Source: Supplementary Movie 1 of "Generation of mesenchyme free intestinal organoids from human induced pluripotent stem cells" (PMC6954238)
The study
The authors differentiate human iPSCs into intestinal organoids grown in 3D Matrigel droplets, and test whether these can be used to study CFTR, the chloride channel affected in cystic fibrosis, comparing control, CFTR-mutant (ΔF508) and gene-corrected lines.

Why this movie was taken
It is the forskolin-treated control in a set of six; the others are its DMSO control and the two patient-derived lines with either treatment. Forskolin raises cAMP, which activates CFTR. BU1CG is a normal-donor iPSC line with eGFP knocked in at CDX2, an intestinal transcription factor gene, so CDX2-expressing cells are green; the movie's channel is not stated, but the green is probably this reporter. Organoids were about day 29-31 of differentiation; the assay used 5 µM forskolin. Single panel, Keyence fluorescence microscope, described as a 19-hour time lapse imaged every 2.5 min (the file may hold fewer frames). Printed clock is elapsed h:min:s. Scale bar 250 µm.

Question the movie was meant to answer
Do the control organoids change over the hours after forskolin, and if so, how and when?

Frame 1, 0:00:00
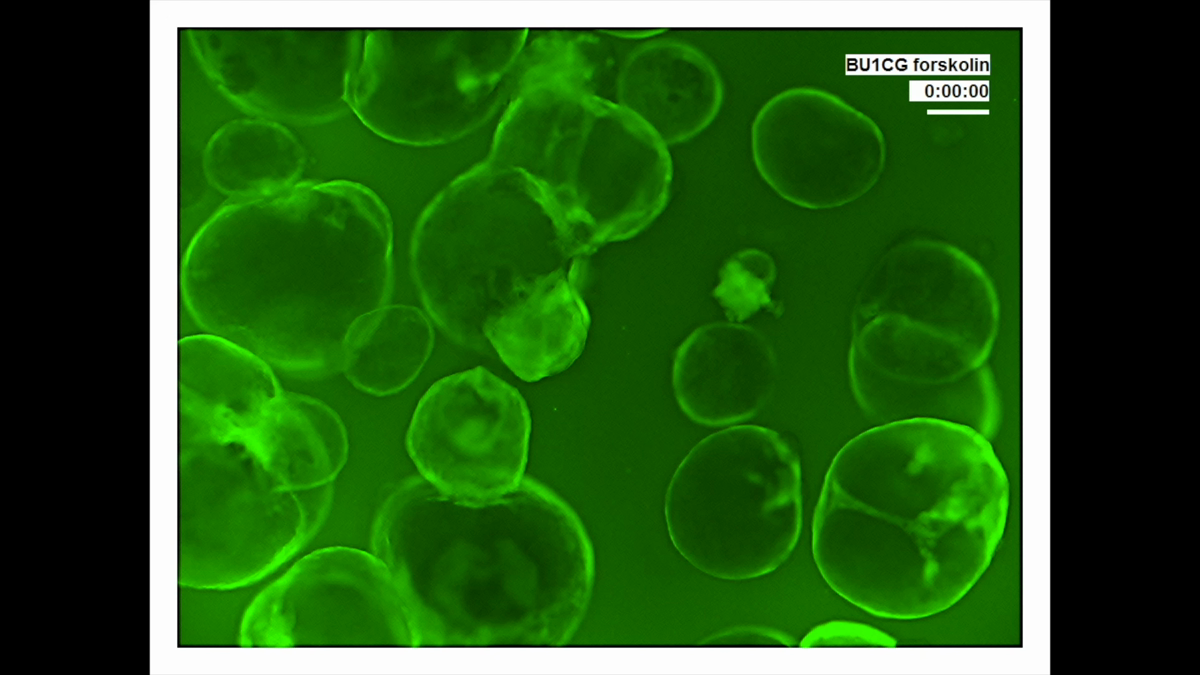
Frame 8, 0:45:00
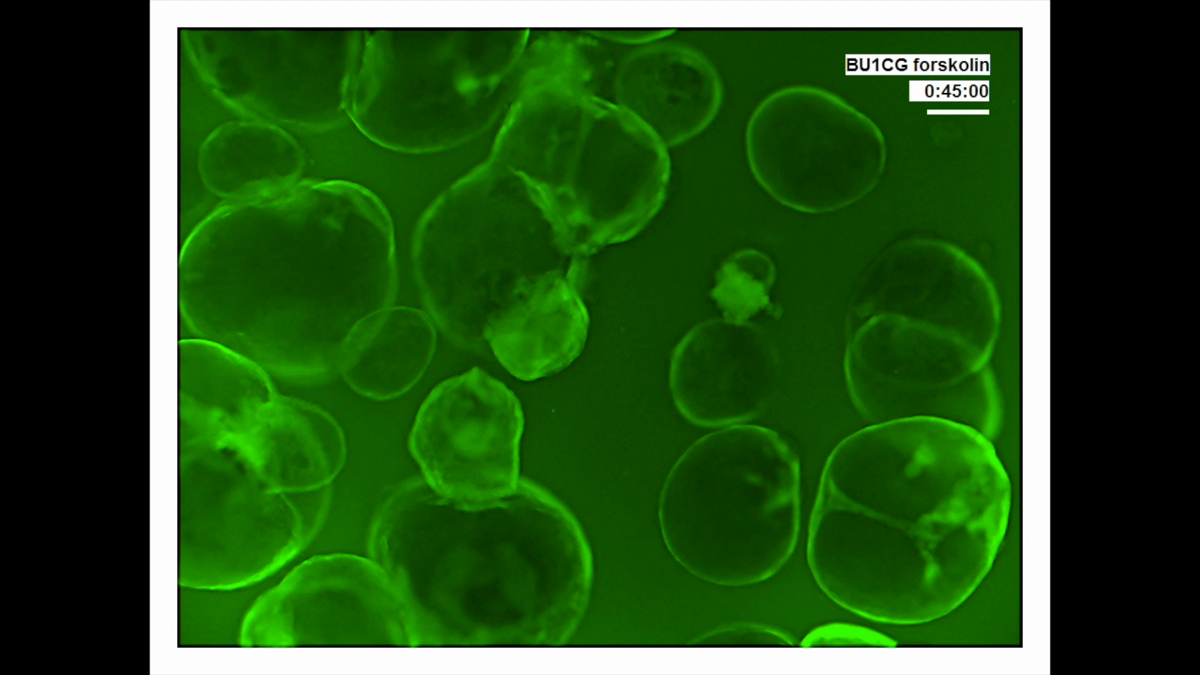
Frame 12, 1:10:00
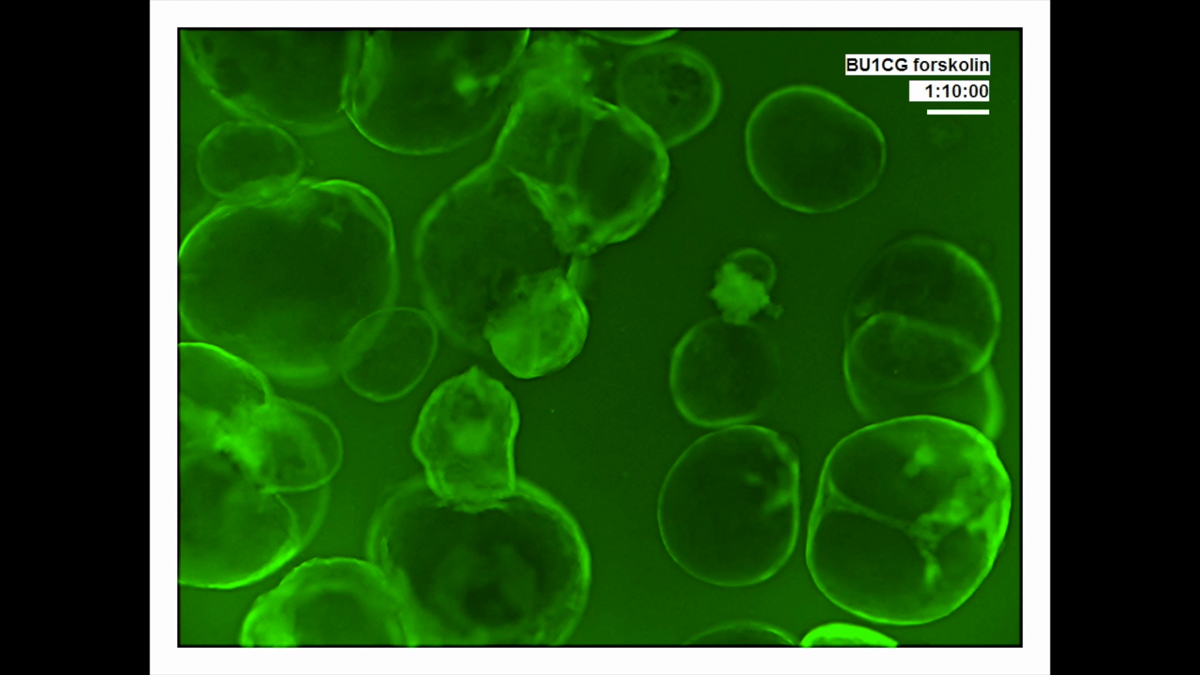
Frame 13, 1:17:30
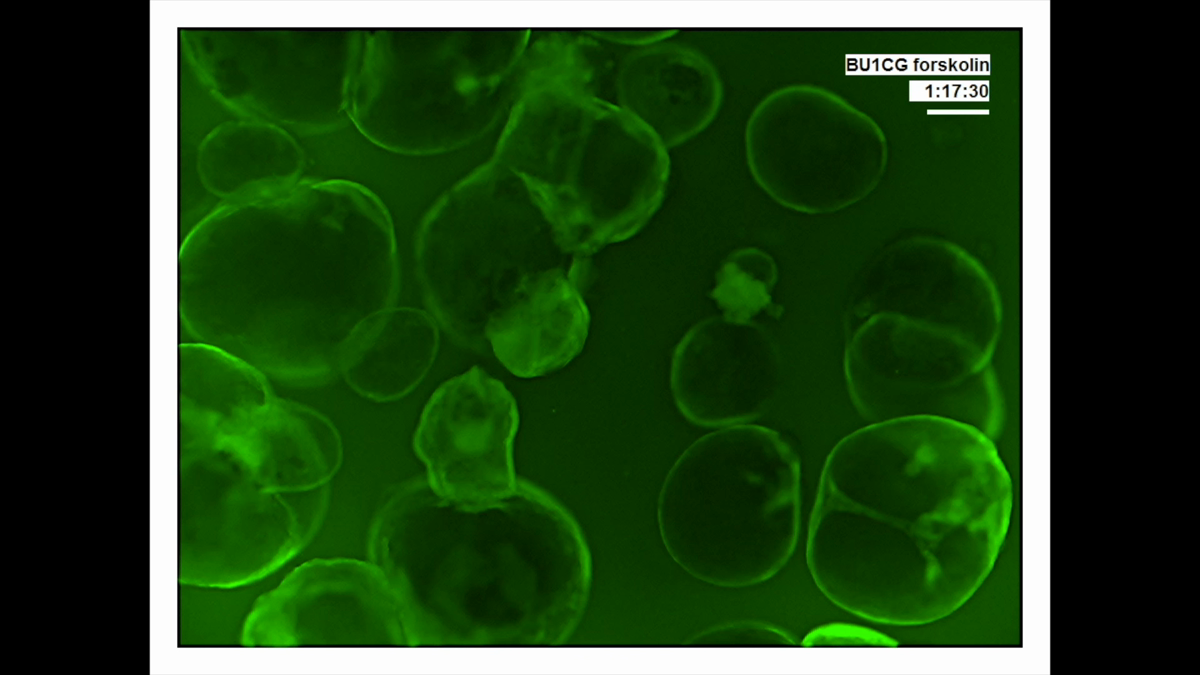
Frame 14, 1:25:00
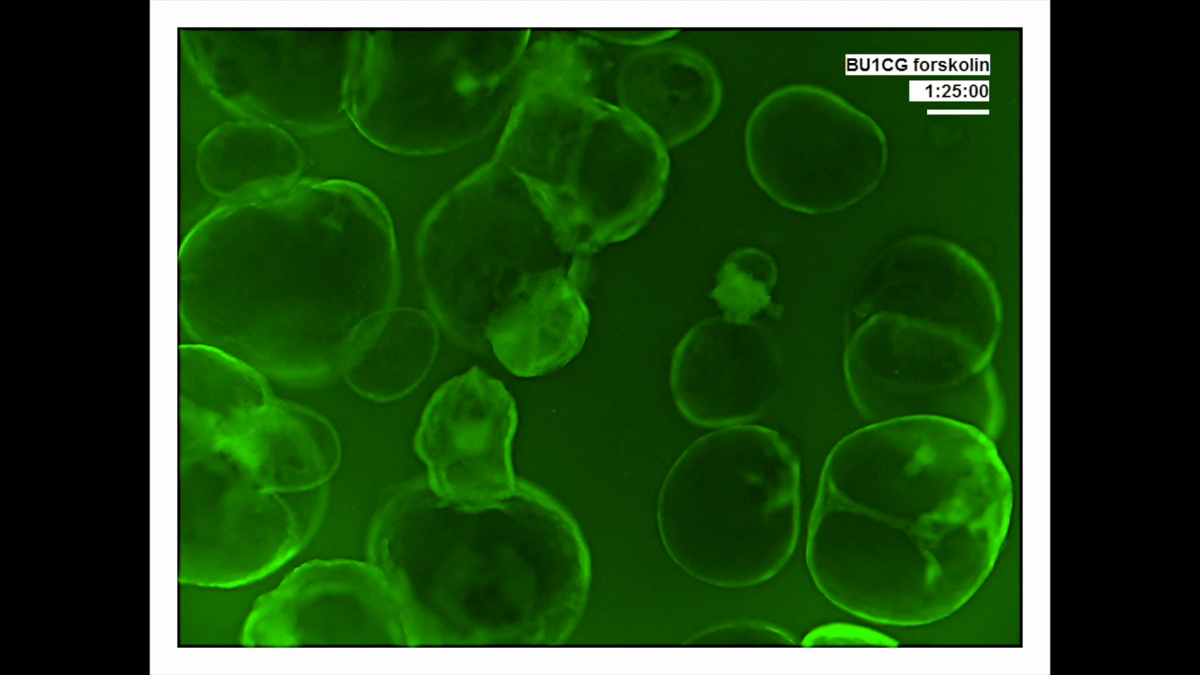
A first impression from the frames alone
After the first burst, the cyst may fill at a nearly constant volume rate, so its slowing diameter need not mean back-pressure. My notes read the falling diameter rate (about 2.5% per hour down to about 1%) as rising wall tension or weaker secretory drive. Chaining the notes' own volume estimates gives a different picture. The cyst gains roughly 0.19 starting volumes per hour in the first 45 min, then about 0.09-0.10 per hour until near 12 h, falling only to about 0.075-0.085 by the end. A fixed number of cells each secreting steadily would give this, with diameter growth slowing for geometric reasons alone. A short fast phase followed by a long, nearly linear phase suggests two components, for example a cAMP burst or handling transient on top of steady basal secretion. The outline growth is seen. The volume figures assume depth scales with the outline, and constant secretion per cell is inference.

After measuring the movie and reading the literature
One intestinal cyst fills at near-steady volume rate
After a quick first burst, one isolated forskolin-treated intestinal cyst takes on a nearly steady estimated volume of fluid per hour, so most of its apparent slowing is geometry, but the other three cysts traced in the same movie slow down in volume too.

No 3D volumes, cell counts or inhibitors are available, so the mechanism is untested. All volumes assume that depth follows outline.

Forskolin raises cAMP, opens CFTR and drives fluid into the lumen (established knowledge). The first reader proposed that one smooth cyst's slowing diameter hides a nearly constant volume rate after a burst. I traced it in every frame with two edge definitions. For that cyst the observation holds: about 0.19 starting volumes per hour in the first 45 min, then 0.085-0.11 to the end. The burst adds about 9% with a time constant of 16-19 min. Blur, zoom, brightness jumps and gel expansion do not explain it. The rate is not strictly constant: a slowly saturating curve fits better. Of the 2.4-fold fall in diameter rate, volume growth explains about 2.0-fold and a true decline about 1.2-fold.

It does not generalise across this movie. The other three cysts traced lose about half or more of their volume rate. Across the eight forskolin organoids traced in two movies, three are near-constant (A, mid, and top while refilling), one is doubtful and four decline. Crowding may explain part of this, but mid touches a neighbour and stays steady. In DMSO, none of three is cleanly constant, and one doubles its rate early.

The most informative case is a single corrected-line organoid, top. It collapsed to 0.52 of its volume at 4 h, then refilled at 0.137-0.152 starting volumes per hour from 5.5 to 16 h, through its original size without a break. Even here a weakly saturating curve is preferred, the rate is lower at both ends, and the organoid deflated later. It argues against strong progressive back-pressure in that organoid; it does not exclude wall relaxation or growth.

A burst is resolved in four of eight forskolin organoids and clearly in none of three DMSO organoids. That is too few, from one well each, to assign it to forskolin rather than handling. Base medium already contains cAMP.

The paper plots fast-then-slow area for individual WT organoids in Supplementary Fig. 7a; by eye it shows no common constant volume rate. Jejunal organoids swell linearly to 30 min and then vary or collapse, while electrically inflated MDCK cysts plateau under wall tension. What is left as new is small: frame-by-frame volume estimates in two steady cysts and one near-linear refill.

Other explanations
1. Rising back-pressure, contact or falling secretory drive. Minor contributor in A (1.2-fold of 2.4-fold), about 25% as its main cause; about 60% as a main contributor in B, C and small. For: saturating fits, about twofold falls in volume rate. Against: mid, and top passing its old size at an unchanged rate. Top may have grown or relaxed its wall meanwhile, so this does not exclude tension.
2. Depth does not follow outline (flattening). About 25%. For: single plane; V ~ area makes A's rate fall 0.063 to 0.040. Against: outline aspect of A stays about 1.18-1.22, though in-plane shape says little about depth.
3. Constant flux per wall area. Under 5% for A and mid; not excluded for D3, where it is within BIC 4 of constant volume rate.
4. Burst from handling, warming or medium change rather than forskolin. About 40%. Resolved burst in 4 of 8 forskolin organoids (A, B, C, mid) versus 0 of 3 DMSO; by simple arithmetic that split has a one-sided exact p of about 0.21. Each condition is one well and the DMSO organoids began folded and dense.
5. Focus, display or tracking artefact. Under 5% for A (zoom, blur and distance checks). Tracks D3 and left contain jumps and are not relied on.

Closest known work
Nearest: the source, PMC6954238 (Fig. 7, Supp. Fig. 7 and passages opened): same assay, fast-then-slow area kinetics in individual organoids; no volume law.
PMC5101536 (passages opened): human jejunal organoids swell linearly to 30 min after forskolin, then vary, some plateauing, some collapsing. Same: early phase, heterogeneity, collapse. Differs: area, up to 4 h, no rate model.
PMC10997591 (passages opened): electrically inflated MDCK cysts plateau near 5 h under actomyosin tension. Differs: a tension-limited case.
PMC8664257 (passages opened): Hydra spheroids inflate, rupture and re-inflate; inflation quantified as a radius slope. Same: refilling. Differs: organism, osmotic cause, no volume-law test.
PMC12238380 and PMC9171199, passages opened: lumen pumping and fusion; chloride-dependent gallbladder swelling. Neither gave this kinetic analysis in the passages read.
PMC10937908, PMC8699884: search openings only.
Left as new: the frame-by-frame volume estimate in A and mid, and one near-linear refill through the original size.

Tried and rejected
- Line plus burst over the whole A record ran to a non-physical solution; the burst was fitted on the first 2.3 h only.
- Left's burst: fitted amplitude 0.026, time constant 0.09 h on the first 1.1 h, but its first-45-min to 1-3 h rate ratio is 0.87, so not counted. Small: ratio 2.15 but fit unresolved (0.345±0.471), so not counted. D1: marginal fit (0.031±0.017, dBIC -14), ratio 0.98. Top and smallR show no burst.
- A step near 8-9.5 h: best breakpoints 9.5 h (A), 8.25 h (B), 9.25 h (C), a check. Smooth slowing would give similar breaks and I did not separate the two, so no synchronous event is claimed.
- Small's model fits include its deflation and are discarded; D3, left and smallR have jumps or noise.
- Dark-area counts, relative to start: RC204 forskolin 1.32, RC204 DMSO 1.47, RC204-corr DMSO 0.95. Not validated on a visible case and sensitive to darkness and focus; taken at face value they would not show the deltaF508 line as a clean non-growing control.

